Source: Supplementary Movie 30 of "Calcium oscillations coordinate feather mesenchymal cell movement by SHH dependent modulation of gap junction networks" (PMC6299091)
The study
The authors culture pieces of embryonic chicken dorsal skin, in which feather buds keep developing, and use imaging, drugs and genetic tools to study ion channels, gap junctions and cell movement during bud elongation.

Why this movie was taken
It belongs to a set tracking mesenchymal cells in control and drug-treated buds. By its number in the text, this one is treated with carbenoxolone, a gap junction blocker; the frames do not name the drug, and the dose for this movie is not given. The skin is Hamburger & Hamilton stage 34. Histone H2B-GFP labels cell nuclei (green). Top left: original recording. Top right: mesenchyme only, with epithelial cells removed by segmentation. Bottom left: tracked mesenchymal nuclei as green spheres, with trajectories coloured by time; the tracks are already drawn in the first frame. The views are 3D renderings; anterior and posterior are not labelled. Z-stacks were taken every 3 min; the printed clock runs from 00:00:00 to 09:15:46. Scale bar 50 µm.

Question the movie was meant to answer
How do mesenchymal cells in the bud move, and in which directions, when gap junctions are blocked?

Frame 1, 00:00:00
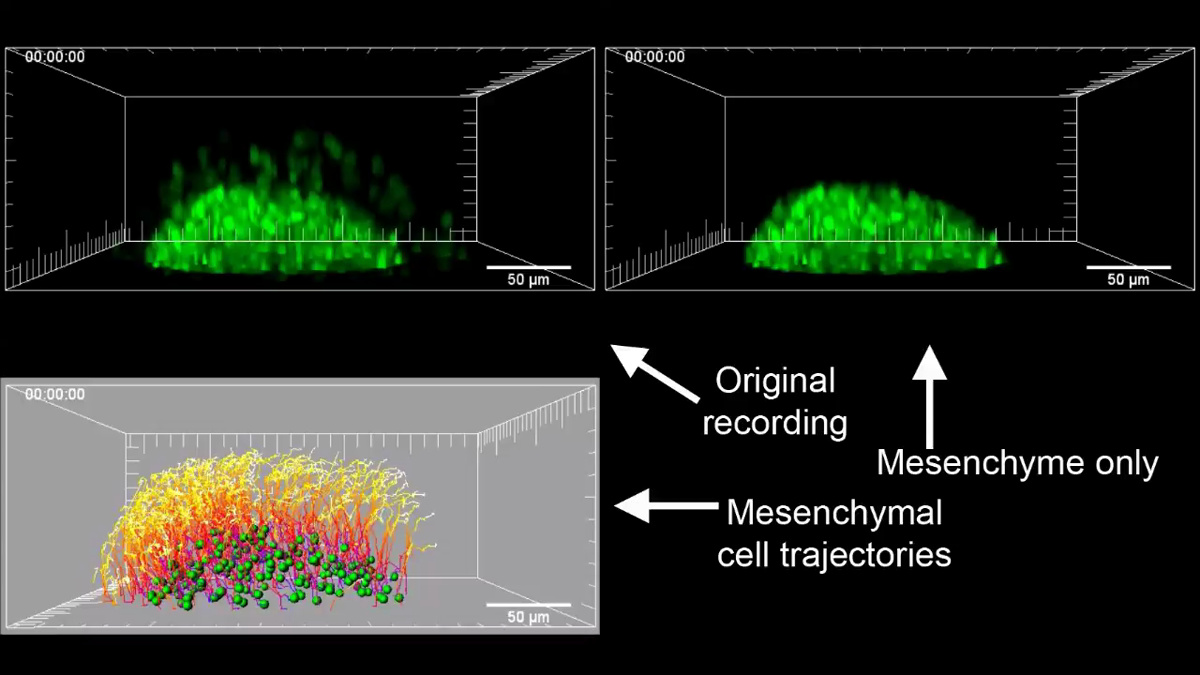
The feather bud is an outgrowth built from two tissues: a core of dermal mesenchyme and the epithelium that caps it. In other skin explants, dermal cells first gather sideways and then move vertically to raise a broad short bud; lengthening into a long bud depends on Shh- and gap junction-mediated calcium signalling and dermal migration [PMC13226717]. At stage 34 short buds show anterior-posterior polarity and start to elongate, though dye passes poorly toward the bud centre until stage 35 [PMC11161087]. Carbenoxolone, the drug presumably used here, should uncouple connexin-linked cells, but it also blocks pannexins and, in endothelium, IP3-evoked calcium release, and depolarises mitochondria [PMC9328419]. The test is whether cells still move in a shared direction without that coupling.

At the start the bud is a low mound. H2B-GFP marks a densely packed mesenchymal core, roughly 150 µm wide and 50 µm high, beneath sparser, dimmer epithelial nuclei that the segmentation removes. The core slopes more gently on one flank, but with no axis labelled I can't call that polarity.

The tracks preview the whole recording: cells will mostly rise along nearly parallel paths. Many early segments slant toward the steeper flank and many late ones bend toward the gentler flank, so the cells appear to share a change of sideways direction. Shared movement could come from migration, but also from tissue swelling, growth or drift of the explant, so the paths alone don't prove active crawling.

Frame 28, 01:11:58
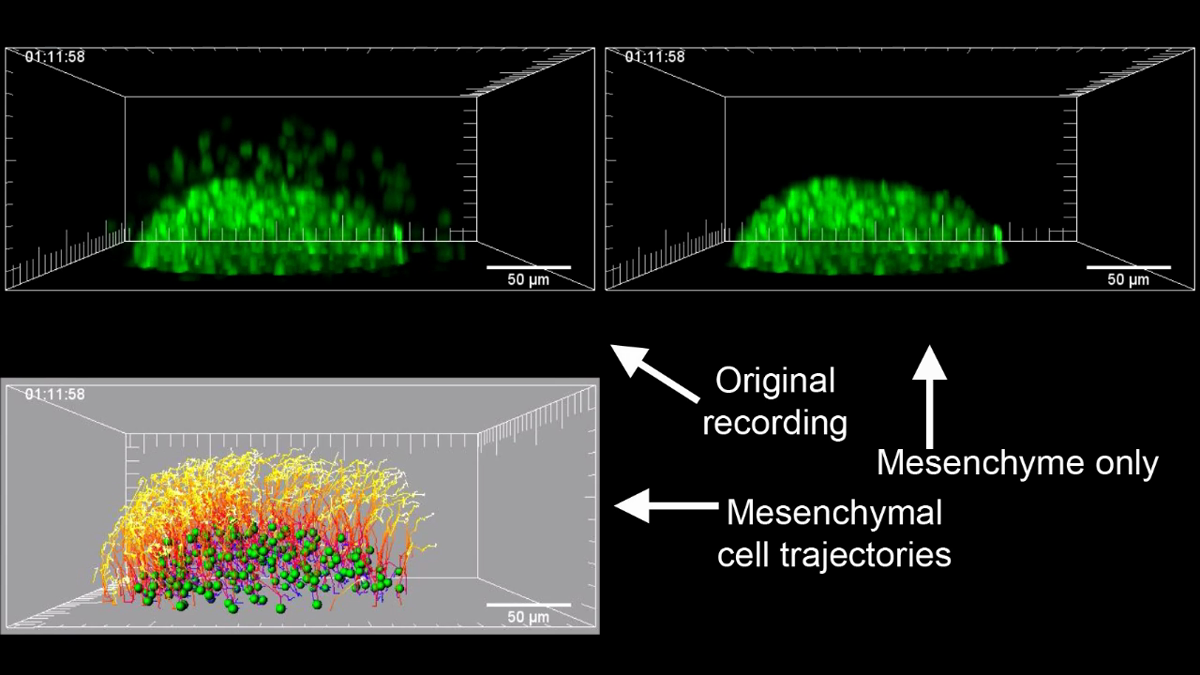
The whole mesenchymal core is being carried gently upward and toward its steeper flank. Over 72 min tracked nuclei rise about 4 µm and shift about 4 µm that way, most on the steeper side (6 µm) and least on the gentler side (2 µm), so the core is also spreading a little. Labelled tissue near the base shifts sideways about as much as the crown. Sliding of the explant could supply this common part, but the epithelial nuclei shift only about 1 µm, so the core may also be moving beneath its cap.

The apex rises about 3 to 4 µm and the epithelial nuclei lift by the same amount, so cap and core rise as a unit. The base creeps out by about 8 µm on the steeper flank and only a few µm opposite. The core's lower face is flat, probably cut by the floor of the segmented volume; a dome rising through that floor would show a wider base even if no cell moved outward, so the widening overstates the spread.

Mesenchymal cells are therefore displaced in this presumably uncoupled bud, though not necessarily by crawling. The lopsided shift is not yet elongation along an axis, and without a control here I can't attribute it to gap junction blockade.

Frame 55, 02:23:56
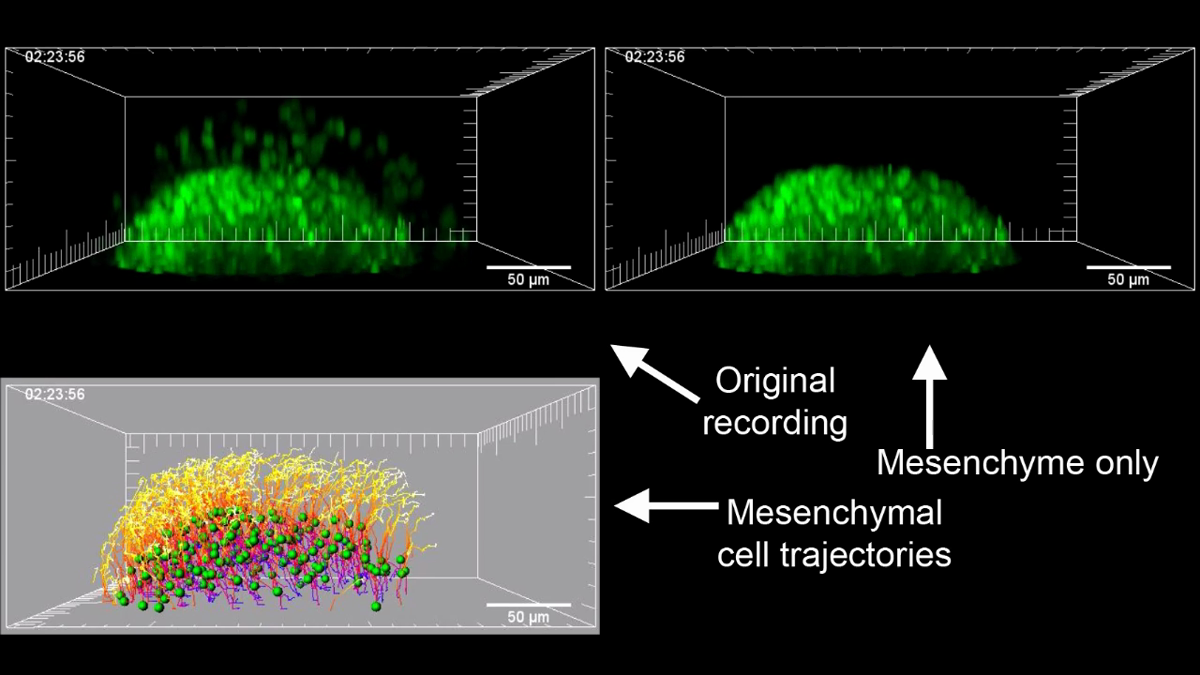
The mesenchymal core now rises faster than it spreads, and its lopsided outline is easing. Its apex rises about 6 µm, mostly in the first 50 min, while the shoulder of the gentler flank lifts further, turning the sloping top into a broad, flatter crown. The edge of the base moves out by about 8 to 9 µm on the steeper flank and 4 to 5 µm on the other.

Tracked nuclei climb about 7 µm past their earliest path segments, and they do so at the foot of the steeper flank as well as in the crown. Sideways they still shift together by about 2 µm toward the steeper flank, including those on the gentler side. The gentler edge is therefore not widening because its tracked cells move outward; more likely, broader tissue is rising into view. Tracks near the steeper foot that lack early segments fit cells entering from below, though later detection is possible. The epithelial nuclei rise roughly 8 µm, so cap and core lift together.

Pushing from beneath, swelling or lifting of the explant could move so many cells upward at once, alongside any migration. Such shared motion needn't require gap-junction signalling, and no tilted elongation is visible yet.

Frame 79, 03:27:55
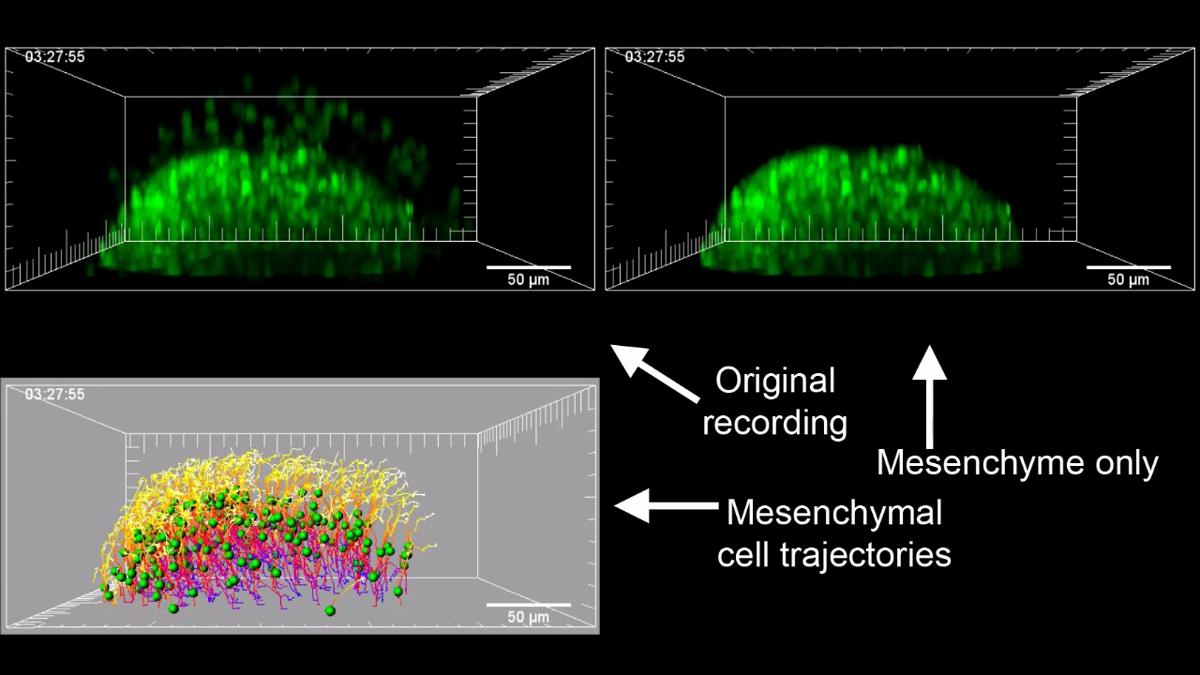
The bud now moves mainly upward. The mesenchymal apex rises fairly steadily by about 12 µm in 64 min, and the epithelial nuclei above lift by much the same. The base spreads early and then nearly stops: it gains about 9 µm on the steeper flank, mostly within the first half hour, but only about 2 µm opposite. The broad crown still isn't leaning toward either side.

Tracked nuclei climb by about 11 µm whether they lie at the foot of the steeper flank, in the crown or on the gentler side. They leave few tracked cells in the deep centre, yet H2B-GFP nuclei still occupy that zone, so cells probably rise into it from below as others leave, alongside untracked ones already there. The remaining sideways shift toward the steeper flank is only about 1 µm.

Such block-like ascent suggests that mesenchyme and cap are being pushed up by growth, swelling or cell movement beneath, or that the explant is lifting through the imaged volume. Neither needs gap-junction coordination between the tracked cells, so shared rise alone can't reveal what uncoupling does; cells changing neighbours or turning together relative to the base would tell more.

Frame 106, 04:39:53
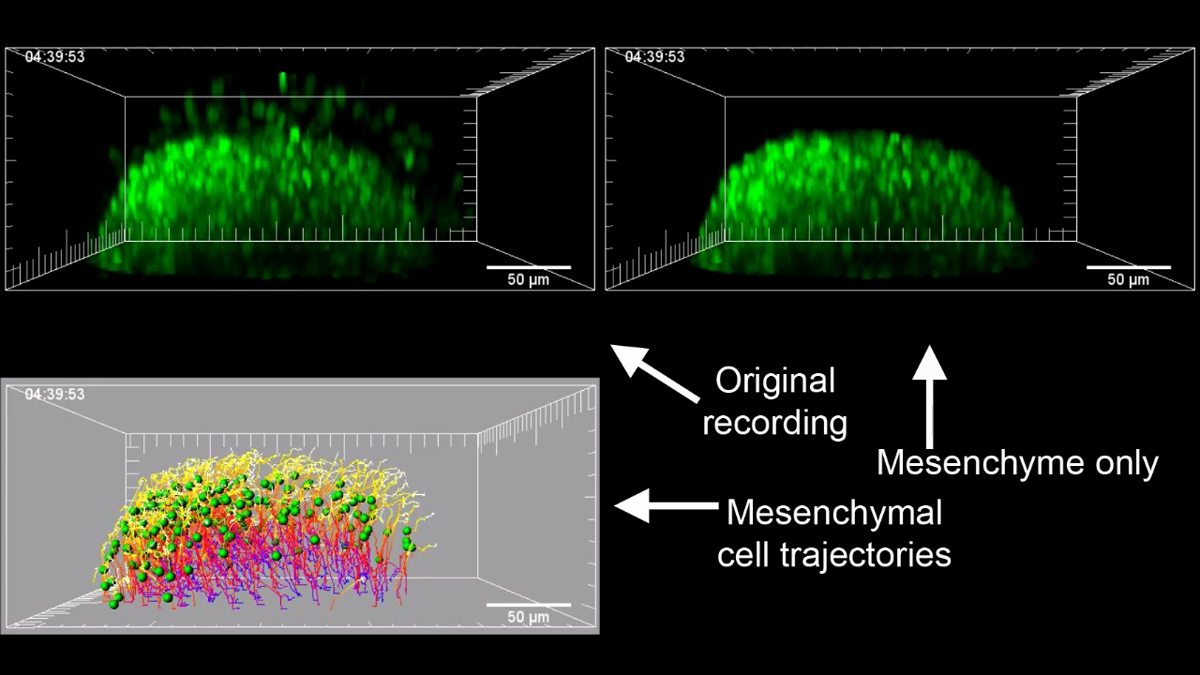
The mesenchymal core keeps rising as a block while its outline fills into a smoother dome. Its apex climbs about 9 µm, the shallow dip between its two crown peaks closes, and the gentler shoulder becomes steeper. The base edge moves out by about 5 µm on the steeper flank; the opposite edge is too dim to place well but moves a few µm, and no tilt has appeared.

Tracked nuclei climb by about 9 µm at the foot of the steeper flank, in the crown and on the gentler side alike, and the epithelial nuclei rise by a similar amount. A few nuclei at the very edge of the foot hardly move, and others appear low there as their neighbours rise, which keeps that region populated. This strengthens the picture of core and cap lifted together, by dermal cells or growth pushing from beneath or by the explant itself lifting. Sideways movement has almost stopped: the steeper and gentler sides part by only about 2 µm, so true outward bulging is small beside the ascent.

The deep centre holds few tracked nuclei and its H2B-GFP is dimming, either because cells are thinning out there or because the thickening bud hides them from the objective. The highest epithelial nuclei now reach the top of the imaged volume, so the cap's full height is no longer visible. Movement under the presumed block is shared but upward, rather than directed elongation.

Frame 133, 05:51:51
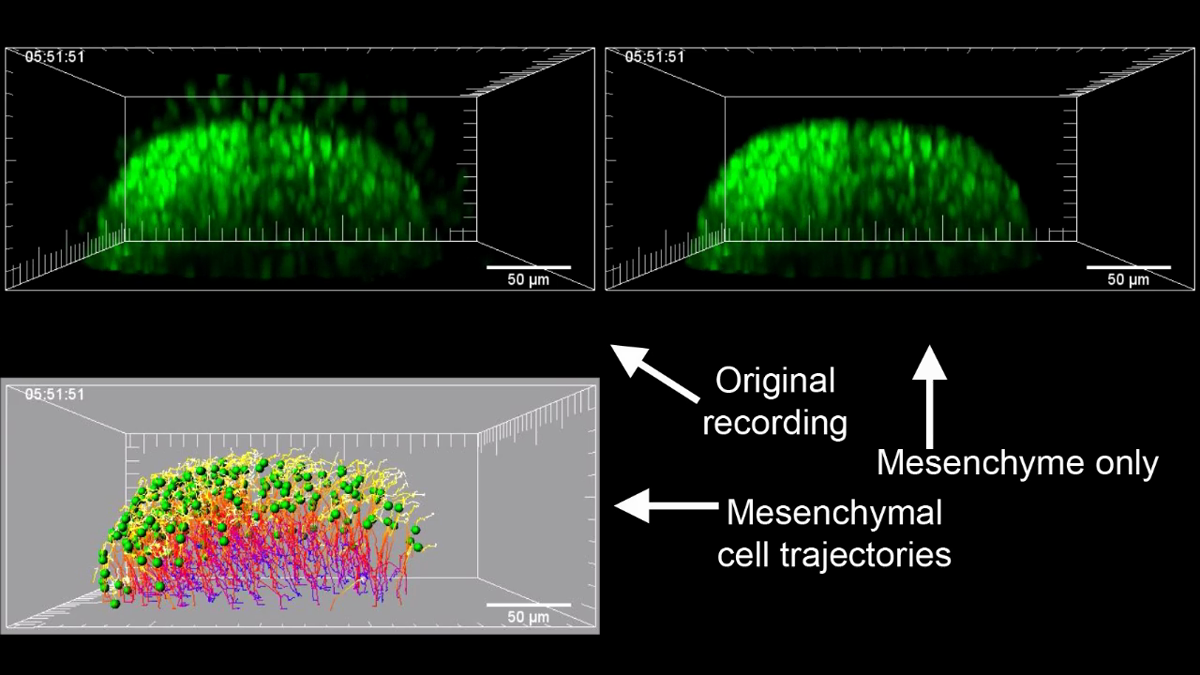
The bud's ascent slows and its sideways movement begins to change direction. The mesenchymal apex rises about 7 µm, mostly in the first 50 min, while the base edge spreads by only about 3 µm. Nuclei on the gentler side shift outward by about 3 µm, while those at the steeper foot show little sideways movement. The gentler shoulder consequently bulges, and the profile becomes more symmetric.

Tracked nuclei still climb together: about 6 µm overall, 4 µm at the foot of the steeper flank and 5 to 8 µm in the crown. So the ascent is now slightly graded, with the foot lagging, and the gentler flank fans outward. Bulging from within could add this to the common lift, and so could cells moving from base to crown. Because core and cap continue to rise by similar amounts, lifting of the explant remains possible too.

The deep base is still dimming, but depth-related signal loss prevents reading this as cell thinning. The uppermost epithelial nuclei are cut off by the top of the imaged volume, so I can't judge the cap's full growth. The sharp brightness divide through the crown is probably optical, not a boundary between cell groups.

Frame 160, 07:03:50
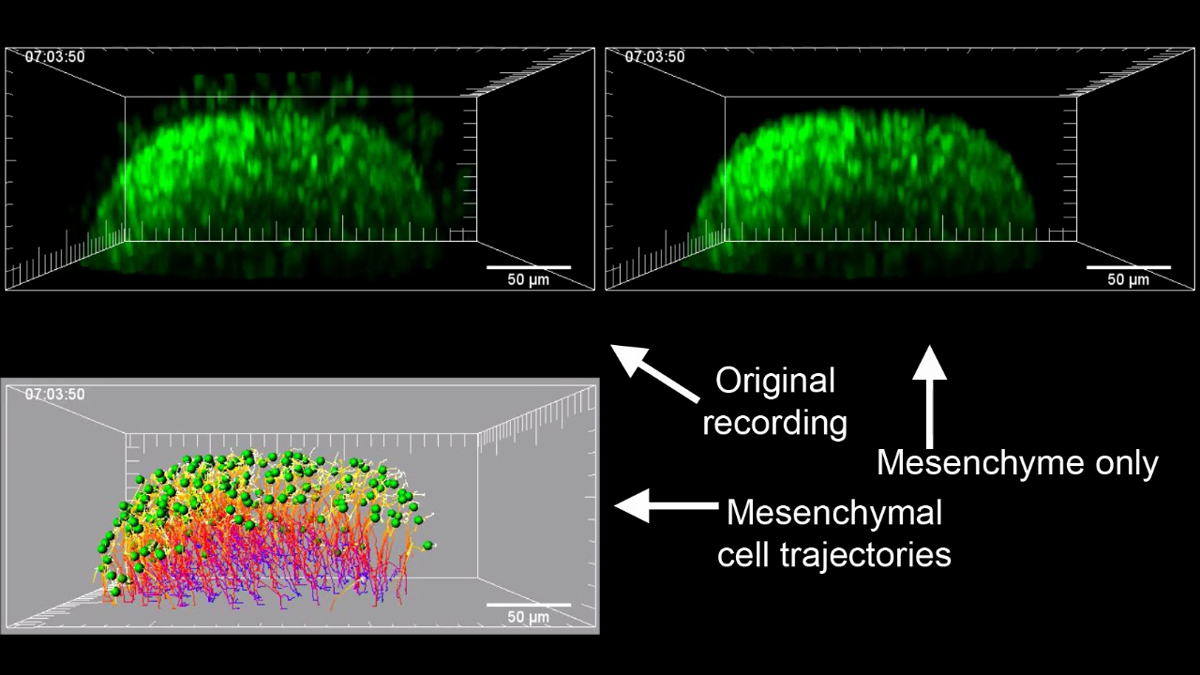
The mesenchyme now shifts together toward the initially gentler flank while still rising. Tracked nuclei on both sides and in the middle move about 3 µm that way in 72 min, the reverse of the bud's early drift. The crown and epithelial cap shift 3 to 4 µm but tissue near the base only about 2 µm. Sliding of the explant could explain the common part; the gradient suggests the upper bud is beginning to lean slightly.

The apex rises about 7 µm, gradually, and the gentler shoulder bulges outward by a few µm. Nuclei at the foot of the steeper flank climb about 6 µm, as much as those elsewhere, so the lift remains shared by core and cap. Cells low on the gentler flank shift most, by up to 6 µm, which adds outward spread on that side.

The tracked cells form an arched band over a darker deep centre. Expansion could be thinning the cells there, but signal loss through thicker tissue would look similar. The brightness divide stays in place while the tissue rises, supporting an optical origin. Under the presumed block, cells therefore do share a sideways direction, but its active part, if any, is small and its relation to the anterior-posterior axis is unknown.

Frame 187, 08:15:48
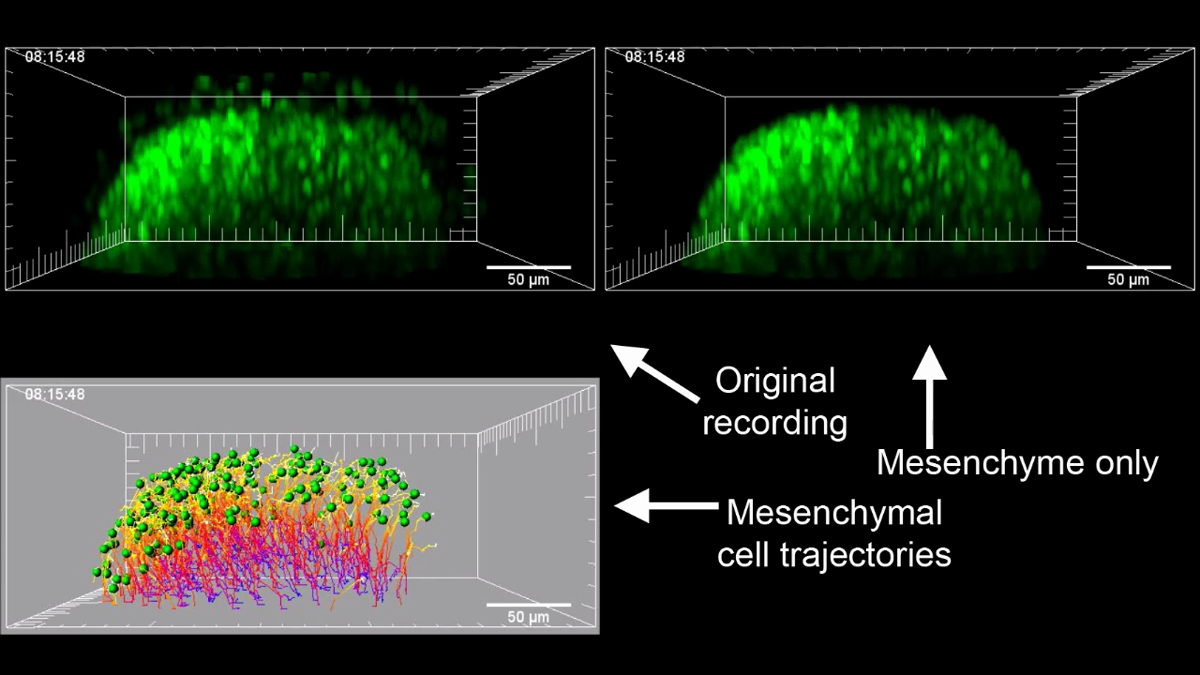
The bud stops rising but keeps shifting toward the initially gentler flank. The mesenchymal apex gains about 2 µm within the first 10 min and then stays level for an hour; the epithelial cap and the tracked nuclei at the foot of the steeper flank stall with it. Such a common stop fits the end of whatever was lifting core and cap together, whether a push from beneath or movement of the explant. Resistance by the cap, prolonged culture, light exposure or the presumed drug could contribute, and the movie can't separate these.

Sideways movement continues: tracked nuclei on both flanks shift about 2 to 3 µm. The crown moves about 4 µm and the cap 3 µm, but tissue near the base only about 1 µm. The gentler flank bulges outward by roughly 4 µm. Because upper tissue outpaces the base, sliding of the whole explant cannot explain it all; the bud is leaning weakly toward that flank, by active movement or passive deformation.

The deep centre stops dimming, which fits depth-related signal loss now that the tissue above no longer rises, but doesn't rule out thinning. A gap opens in the tracked crown beside the brightness divide, although labelled nuclei still fill it and the number of visible tracked nuclei hardly changes, so this is probably local loss of tracking rather than cells leaving.

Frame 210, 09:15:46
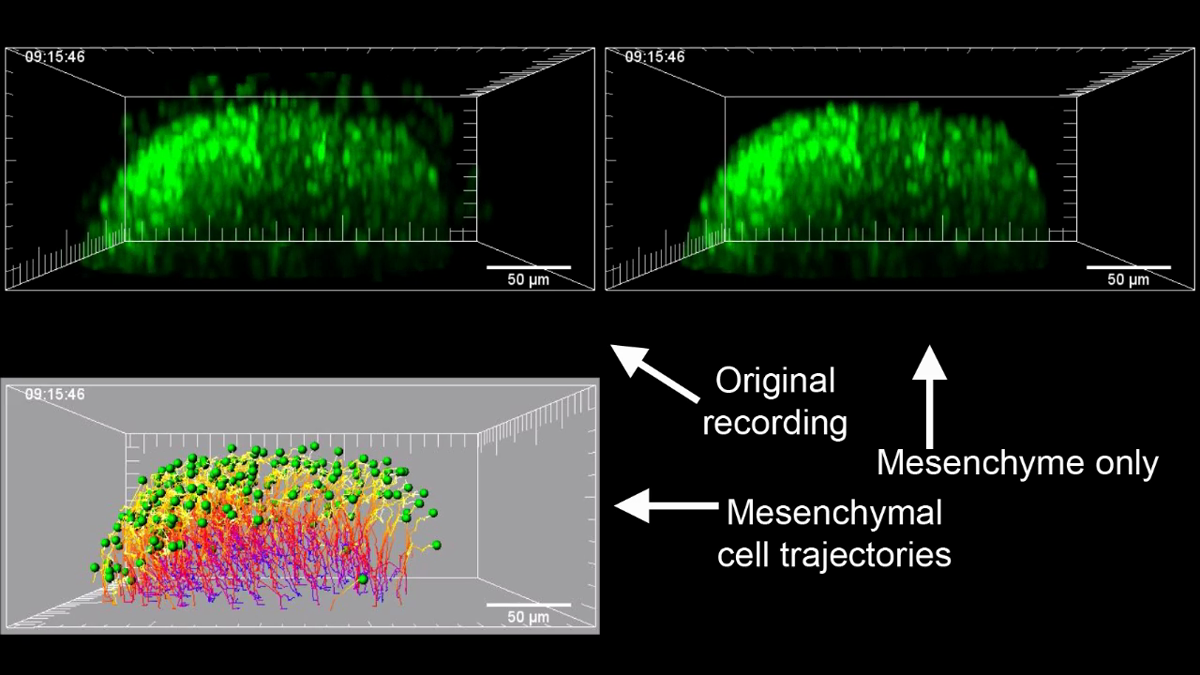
The bud ends the recording with a slight renewed ascent and a continuing weak lean toward the initially gentler flank. The mesenchymal apex and crown creep up about 1 to 2 µm in an hour, while nuclei at the foot of the steeper flank climb about 4 µm. Tracked nuclei on the gentler side move outward by about 3 µm, and those on the steeper side shift the same way by nearly 2 µm; tissue near the base shifts about 1 µm. So the sideways movement is still shared, with part of it probably drift and part leaning or spreading. The gap in the tracked crown partly refills, which favours lost tracking.

A nucleus low on the gentler side, tracked intermittently over the last hour and a half, hardly moves. It may have entered from below or just become detectable. H2B-GFP beneath the crown no longer dims, but whether cells thinned there earlier remains undecided.

Over nine hours, mesenchymal cells under the presumed gap junction block mainly move upward together with the cap. Sideways they shift first toward one flank and then back toward the other, ending with a weak lean rather than a clearly tilted outgrowth. This would fit lost directional coordination, but also a bud still in its vertical phase, and explant drift adds to both motions. Attributing it to uncoupling needs a control bud and the anterior-posterior axis.

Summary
A feather bud is a mesenchymal core beneath an epithelial cap. Other work describes vertical dermal movement that raises a short bud, then elongation that depends on gap junction-mediated calcium signalling and dermal migration [PMC13226717]. Here, under a presumed gap junction block, core and cap mainly rise together.

From 00:00:00 to 02:23:56, the apex rises about 10 µm while the core shifts toward its steeper flank. By 04:39:53 it has gained another 20 µm, its fastest rise, with tracked nuclei at the foot, in the crown and on the gentler side climbing almost equally. The shared sideways shift then reverses toward the initially gentler flank, which fills out. Ascent stalls soon after 07:03:50, adding only about 3 µm by 09:15:46, while the upper bud keeps leaning weakly.

Overall, the core rises nearly 50 µm and widens at its base from roughly 155 to 215 µm. Some widening is wider tissue rising into view, but the dome also broadens at a fixed depth below its apex. Dermal movement from below, growth, swelling and lifting of the explant could all contribute.

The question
Mesenchymal cells move mainly upward, in step with the cap. Sideways, tracked nuclei shift on average about 8 µm toward the steeper flank by 04:39:53, then about 9 µm back, so net sideways movement is near zero. Frames 02:23:56 to 04:39:53 show the shared rise best, and 05:51:51 to 09:15:46 the late lean. Their paths are not random, but passive lifting and tissue expansion could carry cells without signalling between them.

The movie answers partly. It describes directions in this view, not their anterior-posterior meaning, nor what blockade changed. In a companion recording (Supplementary Movie 28, whose treatment I couldn't confirm) the bud leans clearly and tracked nuclei shift the same way throughout, by about 20 µm, but one bud is no proof. A confirmed control, known axis and tested uncoupling are needed; carbenoxolone can also disturb calcium release and mitochondria [PMC9328419].

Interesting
First, core and cap rise in lockstep, and foot and crown stall together soon after 07:00. The shared motion is clear, its cause uncertain. In another companion recording (Supplementary Movie 29) tracked nuclei first fall and then rise together by several µm, so vertical drift may contribute. Beads in the surrounding skin and a deeper imaged volume would separate lifting of the explant from dermal cells pushing up.

Second, tracked nuclei largely leave the deep core, yet labelled nuclei remain there. Tissue rising through the floor of the imaged volume would explain this simply, with untracked cells as an alternative. Photoconverting dermal cells beneath the bud would reveal entry. EdU would show division, which was judged a minor contributor in short buds [PMC13226717].

Third, the sideways direction reverses around 05:00, and the initially gentler flank becomes the steeper one. After 05:51:51 the crown shifts about 9 µm but the base only about 4 µm, so drift alone is not enough. This could be delayed or weak polarity, or uneven mechanical constraint. Axis-marked replicate buds, with and without the blocker and with base motion subtracted, would separate these.

